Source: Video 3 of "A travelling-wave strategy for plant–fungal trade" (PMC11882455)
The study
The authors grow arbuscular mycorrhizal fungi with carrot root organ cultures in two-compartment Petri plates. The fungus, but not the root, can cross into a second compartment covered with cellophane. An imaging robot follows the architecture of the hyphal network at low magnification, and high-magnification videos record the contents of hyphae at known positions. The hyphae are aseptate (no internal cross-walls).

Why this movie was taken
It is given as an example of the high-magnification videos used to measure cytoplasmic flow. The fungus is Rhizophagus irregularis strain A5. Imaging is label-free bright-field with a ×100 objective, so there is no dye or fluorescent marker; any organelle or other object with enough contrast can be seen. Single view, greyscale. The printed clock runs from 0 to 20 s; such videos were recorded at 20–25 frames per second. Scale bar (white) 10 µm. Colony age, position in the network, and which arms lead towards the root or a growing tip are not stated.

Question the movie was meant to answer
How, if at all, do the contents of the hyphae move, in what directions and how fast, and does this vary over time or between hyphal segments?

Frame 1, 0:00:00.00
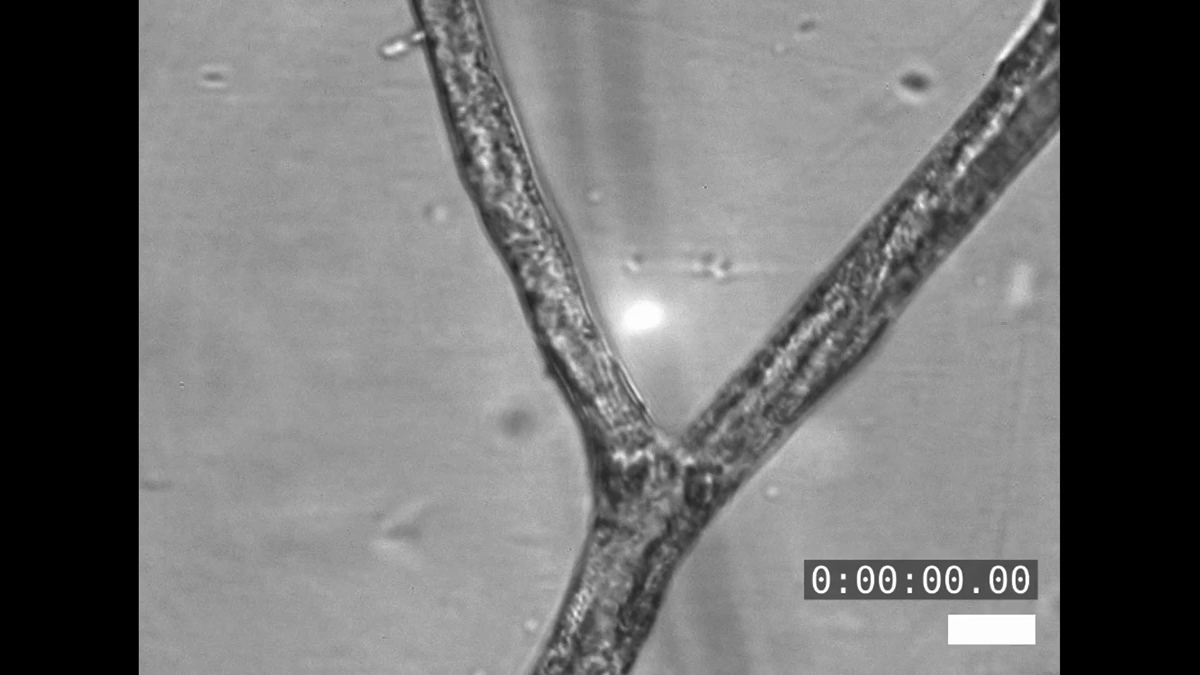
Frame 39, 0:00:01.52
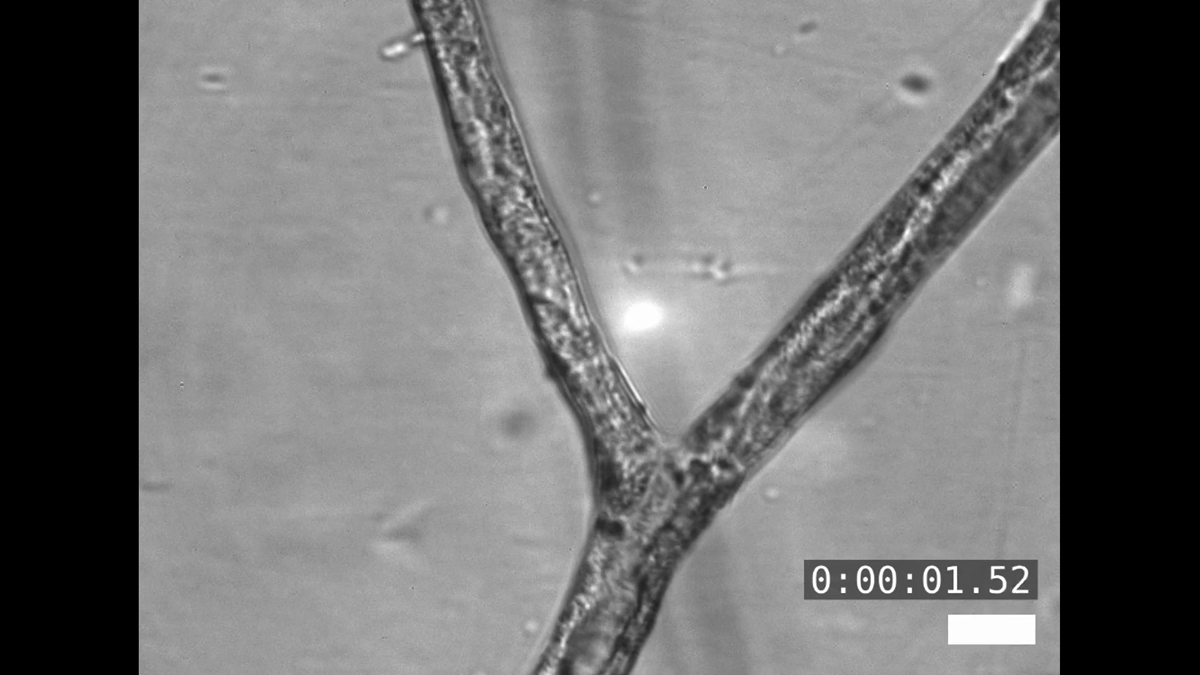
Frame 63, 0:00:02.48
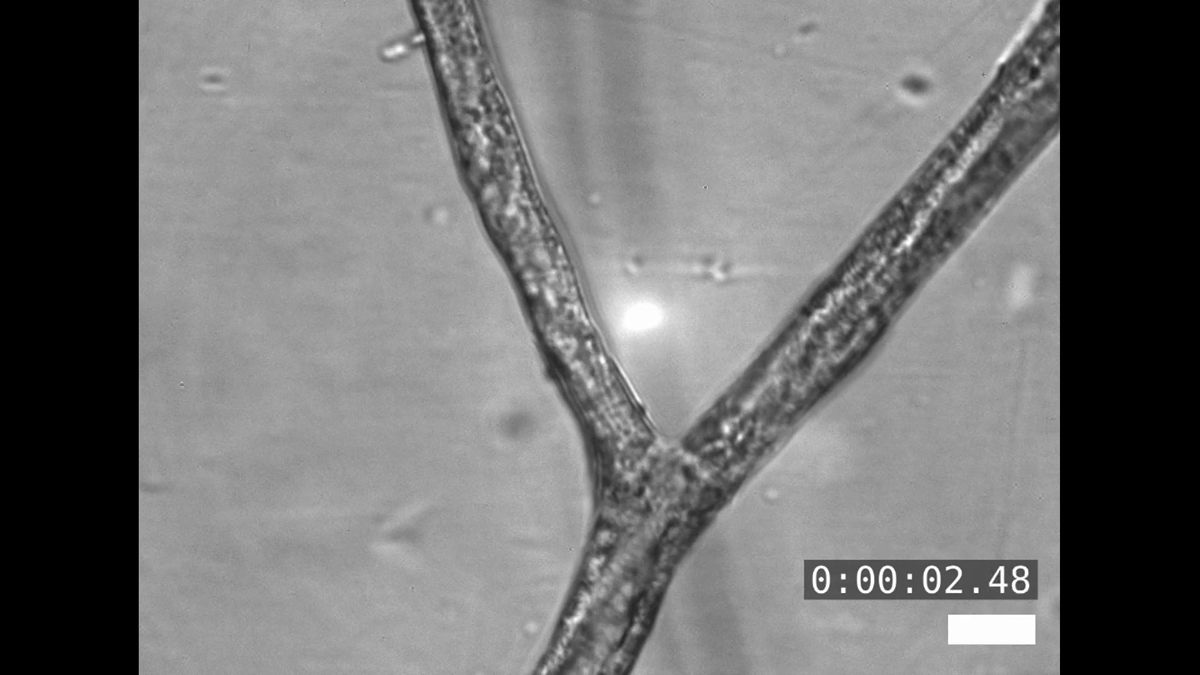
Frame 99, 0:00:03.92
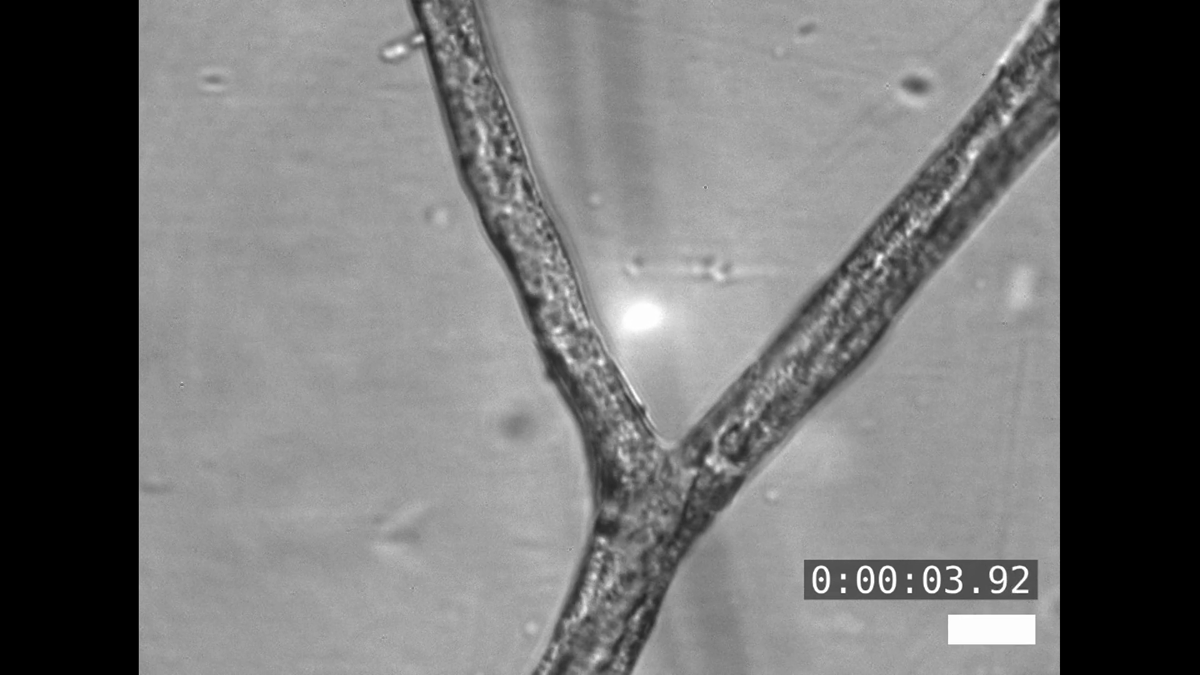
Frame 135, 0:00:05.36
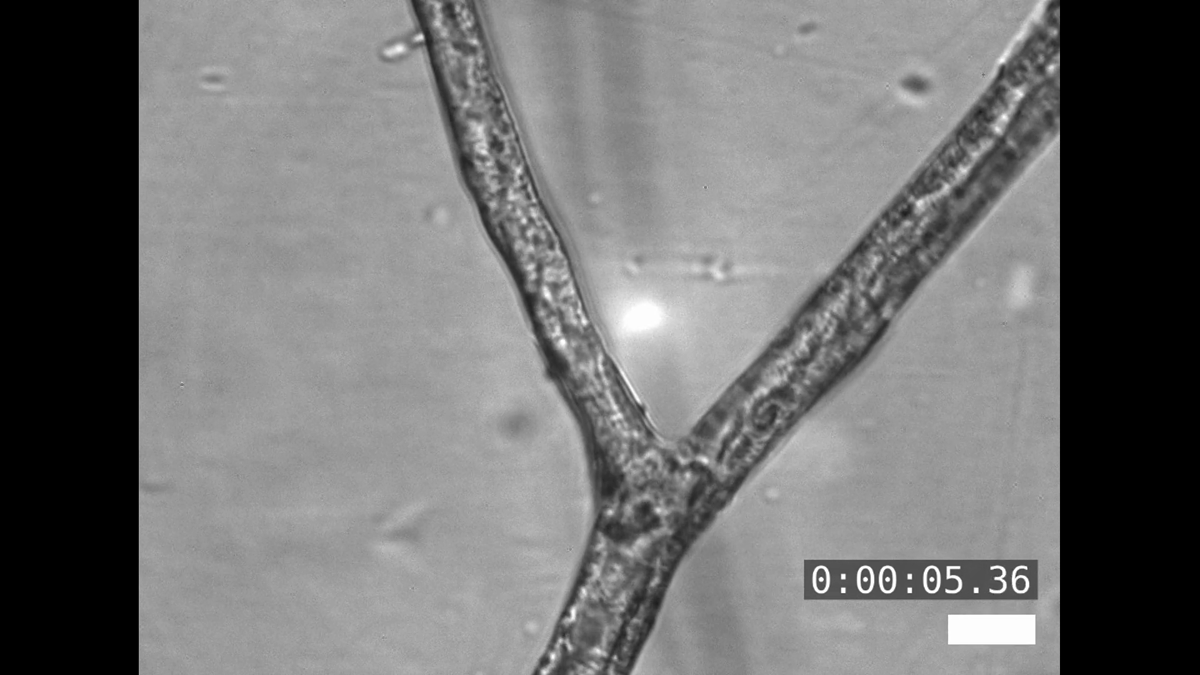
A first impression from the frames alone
Left arm's outward stream holds near 5 µm/s while everything connected to it changes. By the notes' measurements, outward granules in the left arm stay at 4.5-5 µm/s while inward packets of 5-16 µm/s pass them, then stop, and while the right arm's flow rises about threefold. Under one shared pressure source, speed in this branch should change when flow in the connected arms changes. A steady speed independent of the counterflow suggests a separately regulated, perhaps motor-driven, stream added to variable bulk flow. The constancy itself is the unusual observation; the mechanism is inference.

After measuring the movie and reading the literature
One fungal stream barely heeds its changing counterflow
In the outer part of one hyphal branch, in one 20-second movie, granules streaming outward kept a speed of about 4.4–5.4 µm/s while material moving the other way in the same tube rose to about 20 µm/s and faded, but the steadiness did not extend to the stretch beside the junction or to the neighbouring branches.

The tests that would settle cause (inhibitors, pressure changes, depth-resolved imaging) cannot be run on this movie, and repetition came out mostly against: 1 of 6 testable segments in other movies resembles it. What follows concerns one arm of one hypha for 20 s.

I straightened each arm, separated outward from inward motion and measured speeds by lane. In the outer left arm the claim mostly holds. Outward granules move at 4.4–5.4 µm/s (CV 5.7%), while inward material in the same lanes climbs from 8 to about 20 µm/s by 3.5 s, falls, pulses again at 10–11 s and largely fades after 14 s. The right arm meanwhile rises from 5.5 to about 12 µm/s and the lower arm partly reverses. The method is not blind: a synthetic constant stream and a synthetic 20% slowing, added under the real inward signal, were both recovered.

Several measurements go against it. Outward speed is about 10% lower in both inward pulses than between or after them. That is the reader's own refuting direction; the slope is only -0.03 and no correlation passes a circular-shift test, so neither dependence nor strict independence is proven. Sub-regions scatter more than the median and agree weakly. Within 6–20 µm of the junction the stream ran at 2.5–2.9 µm/s for the first 4 s and about 4 later. This coincides with the first inward pulse, but the second pulse brought no such slowing, so it may reflect the junction rather than counterflow. In the right arm a stream of similar initial speed is accelerated by the bulk, with no separate slow component resolved after 17 s. Hence 1 of 3 arms is steady, and only in part.

One pressure drop along the tube would not by itself move material both ways, so a second drive or a layered flow is needed, as for any antiparallel stream. The steadiness adds only that coupling is weak in this stretch. Granules on tracks, separate depth layers, or a stream that happened to be steady all remain open; regulation is not shown.

The source paper reports antiparallel streams, variable speeds and reversals and leaves mechanism open; the four flow-related figures I opened do not compare one stream with the other. An oomycete in which some nuclei move against bulk flow, reduced by benomyl, is the nearest outside parallel. What is new is one within-movie comparison: a modest new case of a known kind.

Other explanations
(1) Layers separated in depth or by vacuole/membrane, each driven separately, with no granule motors. For: bright-field projects depth; both directions appear in the same lateral lanes. Against: still needs opposing drives. About 25%.
(2) A normally variable stream that happened to be steady for 20 s. For: 5 of 6 testable segments elsewhere do not show it, the proximal stretch and right arm vary, and the dips follow both pulses. Against: it stayed within about 10% through two pulses. About 15%.
(3) Measurement artefact. Against: injection and drift tests. For: the median hides region scatter. About 5%.
(4) One pressure-driven plug as sole driver of the left arm: does not fit, since both directions coexist until about 14 s, though it fits much of the right and lower arms after 15 s. Under 5%.

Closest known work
Nearest opened: PMC11882455 (source): same fungus, antiparallel streams, variable speeds. New here: only the within-movie comparison, i.e. that in one arm outward speed changes about 10% while counterflow changes several-fold.
PMC6775453 (opened by search terms): Phytophthora palmivora, an oomycete; most nuclei dragged by bulk flow, a minority anchored or moving against it; benomyl reduces active movement. Same: some cargo independent of bulk flow. Differs: organism, cargo, speeds below 1 µm/s in the passages read, no steady stream compared with changing counterflow.
PMC8027207 (opened by flow terms): nothing relevant in the passages returned.
PMC2694278 (Neurospora streaming): title seen only, not opened.
Eight searches gave no closer match in the openly licensed set; older streaming literature may lie outside it.

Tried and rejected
Drift or repeated frames; direction-filter crosstalk or insensitivity; a separate residual 5 µm/s stream under the right arm's fast flow, none resolved after 17 s. My own idea that coupling to counterflow appears near the junction: kept only as a possibility, because the second pulse did not slow the proximal stream (3.8–4.2 µm/s). The weighted inward speed of a check is compressed towards 11 µm/s by its background, so a check peaks are used. A check's "prox" values fell below its search grid and a check's long-window values were NaN; both replaced by a check. Checks and part of 18 failed.

